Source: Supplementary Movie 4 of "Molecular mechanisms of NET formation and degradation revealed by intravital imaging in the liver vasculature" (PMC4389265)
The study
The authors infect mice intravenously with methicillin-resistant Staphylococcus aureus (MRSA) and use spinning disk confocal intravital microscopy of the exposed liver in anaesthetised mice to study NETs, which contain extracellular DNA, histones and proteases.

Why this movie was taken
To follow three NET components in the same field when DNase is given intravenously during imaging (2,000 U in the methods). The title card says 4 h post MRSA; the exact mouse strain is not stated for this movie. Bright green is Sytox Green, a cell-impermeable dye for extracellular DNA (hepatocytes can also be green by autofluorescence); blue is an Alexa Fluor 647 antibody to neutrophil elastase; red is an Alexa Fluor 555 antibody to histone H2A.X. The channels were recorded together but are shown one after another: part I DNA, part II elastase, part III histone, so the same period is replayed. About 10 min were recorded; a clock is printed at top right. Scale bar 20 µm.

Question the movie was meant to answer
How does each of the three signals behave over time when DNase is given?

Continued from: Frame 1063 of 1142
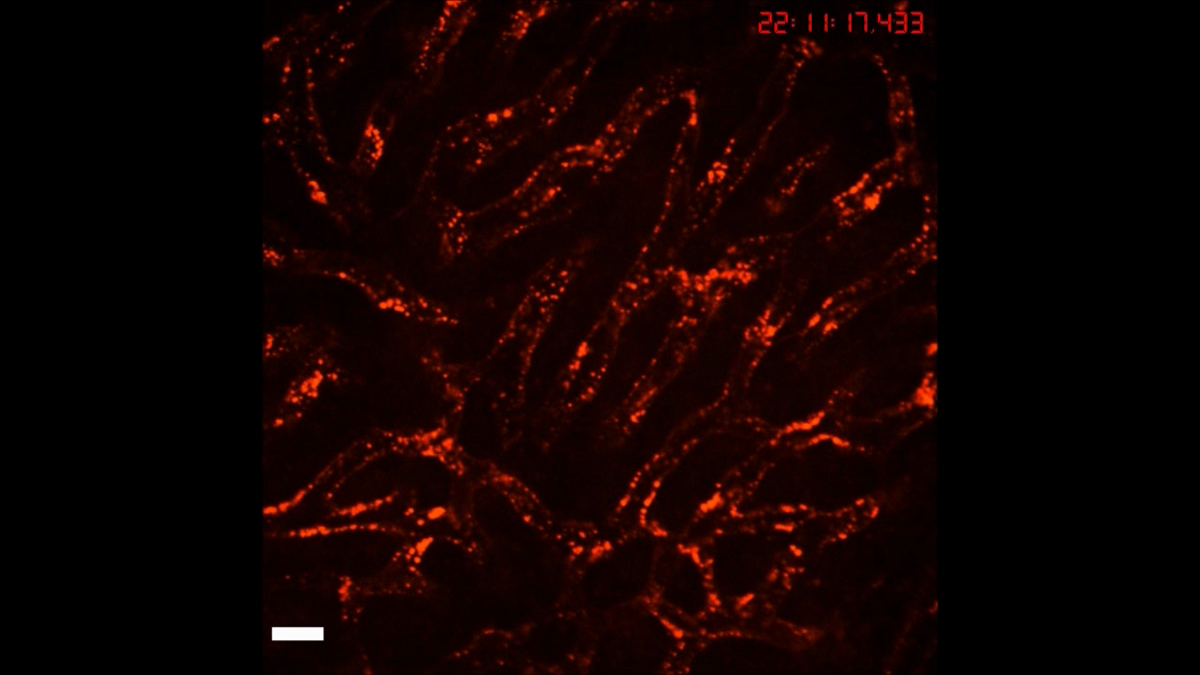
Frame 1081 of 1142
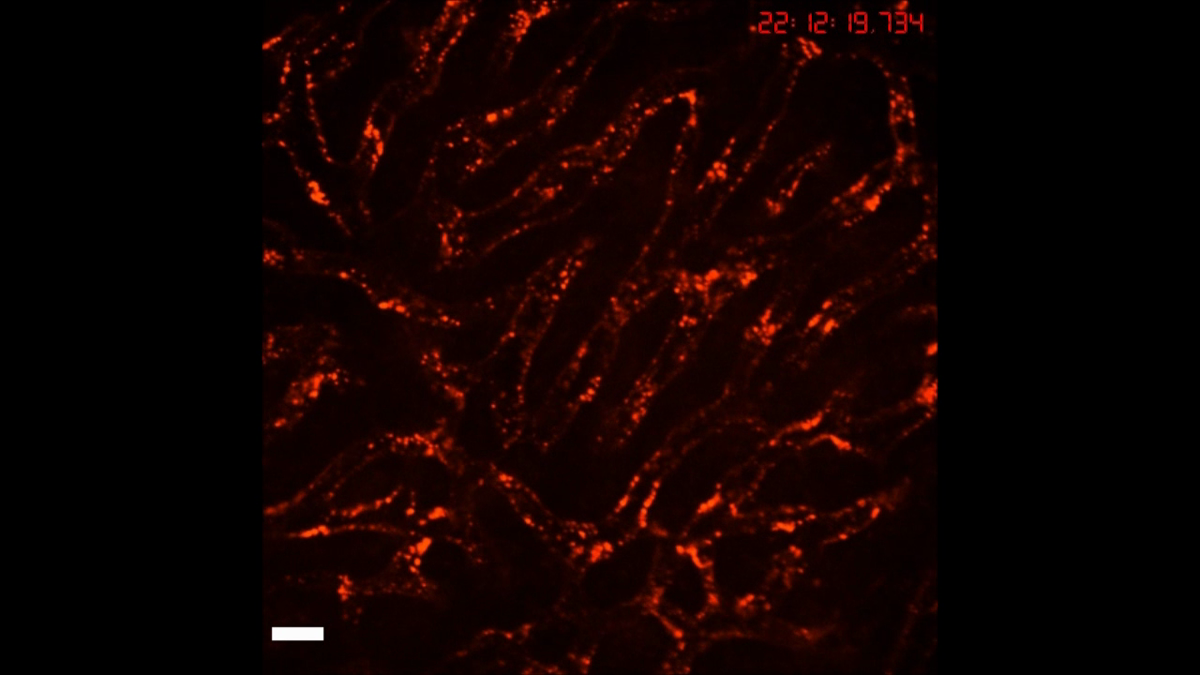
The sinusoids keep their exposed H2A.X more than six minutes after the DNase cue, and the only clear change is a sudden one that probably comes from tissue movement or refocusing rather than histone release. For about 45 s the wall beads and clumps hardly alter. Then, within a 14 s gap ending at 22:12:19, the patch at a central sinusoid branch becomes more diffuse and some bead rows dim, while other wall rows sharpen and a clump appears where there was only haze.

This is the moment when the DNA deposits and the elastase label also changed abruptly. DNase could free or unmask histone, but it would be unlikely to do both at once across so many sites; a new optical section through the same vessels explains the mixture more simply. The histone pattern also moves part of the way back to its form before DNase, as elastase did: label at the large DNA deposit, which had dimmed, returns to about nine-tenths of its starting brightness. Histone is thus still present where nearly all of the visible DNA has gone, and its slow dimming there was not release.

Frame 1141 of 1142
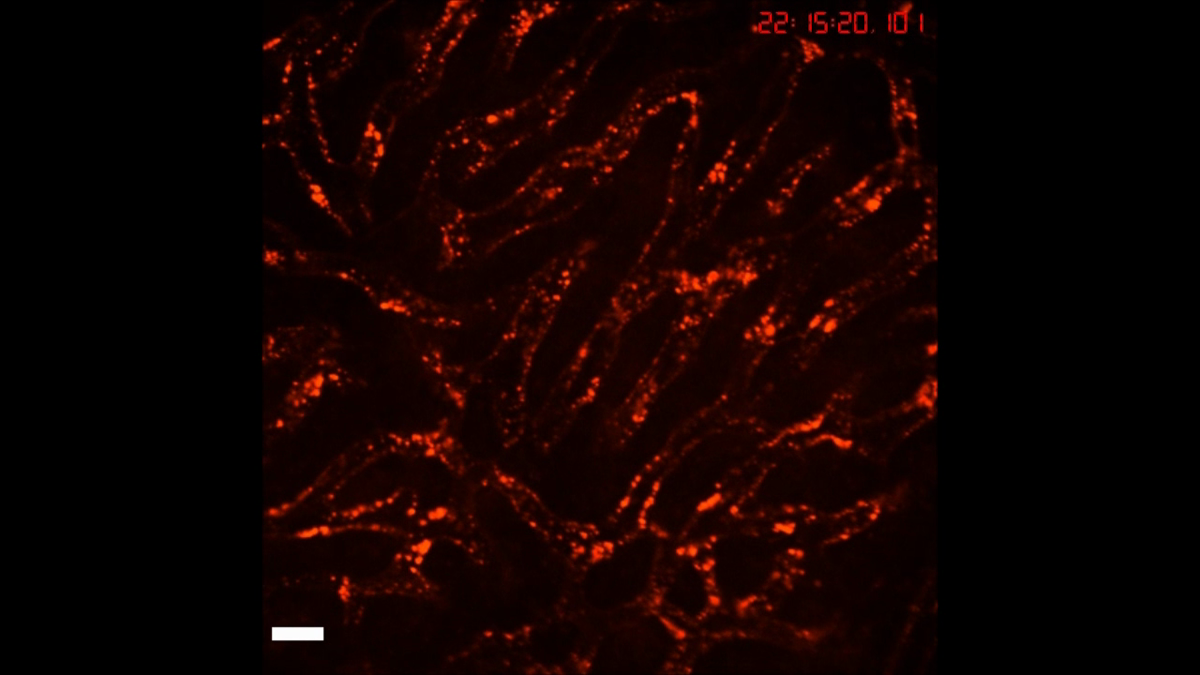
The sinusoids still carry exposed H2A.X about nine and a half minutes after the DNase cue, when most of the Sytox Green DNA has gone. Wall beads and large clumps keep their sites through these last three minutes without general dimming. Where the hooked, large and two smaller DNA deposits lay, histone label stands between about 80% and 115% of its level before DNase, while Sytox Green at the same four sites has fallen to about 15% or less. Most of this histone label, like elastase, is therefore held by something DNase does not cut. Binding to endothelium is a strong candidate, perhaps through von Willebrand factor, which binds purified histone in other work (PMC7738460).

The slow change is local: the patch at the central sinusoid branch and the elongated clumps near it look more or less separated into dots at different moments. Several clumps dim and brighten again within these minutes, so slight focus drift explains this more simply than sorting into vesicles of Kupffer or endothelial cells.

Together, the three sequences show that losing visible DNA is not the same as clearing NET proteins. They cannot show how much of the widespread label came from NETs, whether the antibodies bound specifically, or whether the remaining proteins are still harmful.

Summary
In this infected liver, sinusoids hold a few bright extracellular DNA deposits, probably from NETs or dying cells, and finer DNA dots along their walls. Elastase and H2A.X labels bead the same walls almost bead for bead, many of them where the DNA dots lie. During about a minute of baseline, the DNA deposits hold firm against blood flow. Around the DNase cue, first shown at 22:05:53, material trailing from the hooked deposit goes within seconds and the hook thins. By 22:08:59 the hook is a cluster of bright points and another large deposit is a curled remnant. These remnants then fade more slowly until little is left by about 22:15, as expected if exposed linking strands are cut first and compact or protein-shielded chromatin later. At 22:12:19 the optical plane changes abruptly: elastase and H2A.X patterns step back toward their baseline form, but the DNA does not return. Both protein labels are largely in place to about 22:15:20. Most of this label is therefore held by something DNase does not cut, perhaps endothelium or scavenger cells.

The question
DNA falls markedly after DNase: quickly at first (frames 291–352), then gradually (355–478). At four deposits, at most about 15% of the Sytox Green signal remains. Elastase largely persists (631–811), dimming by about a fifth overall, in line with background fading. H2A.X persists without general dimming (934–1141), at about 80–115% of baseline at those four sites. The movie answers clearly how the signals differ: DNA goes and most protein label stays. It answers only partly why. No vehicle-injected control is shown. In an untreated infected liver from the same study, bright Sytox Green lost only about a quarter in slightly over three minutes, so fading alone is unlikely to explain the loss here. The brightest label saturates and focus drifts, so these figures are approximate. Nor does the movie establish that all protein label is NET-derived, specifically bound or active. A small DNA-tethered protein pool could have left unnoticed.

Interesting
1. H2A.X and elastase stay where the hooked and large DNA deposits were digested (frames 285 and 475 against 1139 and 805). Histone there is near its starting level, elastase at roughly two-thirds or more. Confidence is fairly high that label stays, lower that it is intact NET protein. Isotype antibodies and a vehicle injection would test this, and blocking von Willebrand factor could test one possible tether.

2. Elastase, H2A.X and fine DNA dots share many wall sites before DNase. NET fragments may coat the endothelium, or scavenger cells may hold NET fragments or both antibodies in the same vesicles. The coincidence is clear, its cause uncertain, and leakage between dyes could exaggerate the match of the two proteins. Single-label mice, uninfected mice, PAD4- or elastase-deficient mice and heparinase would help separate these.

3. DNA at one deposit did not go evenly: its trailing strand went in seconds, its core in minutes. This could reflect exposed linkers against protein-shielded or engulfed chromatin. Confidence is moderate, because flow at injection could flush loose strands. Z-stacks with CD31, F4/80 and Ly6G markers, and protease given before DNase, would test it.

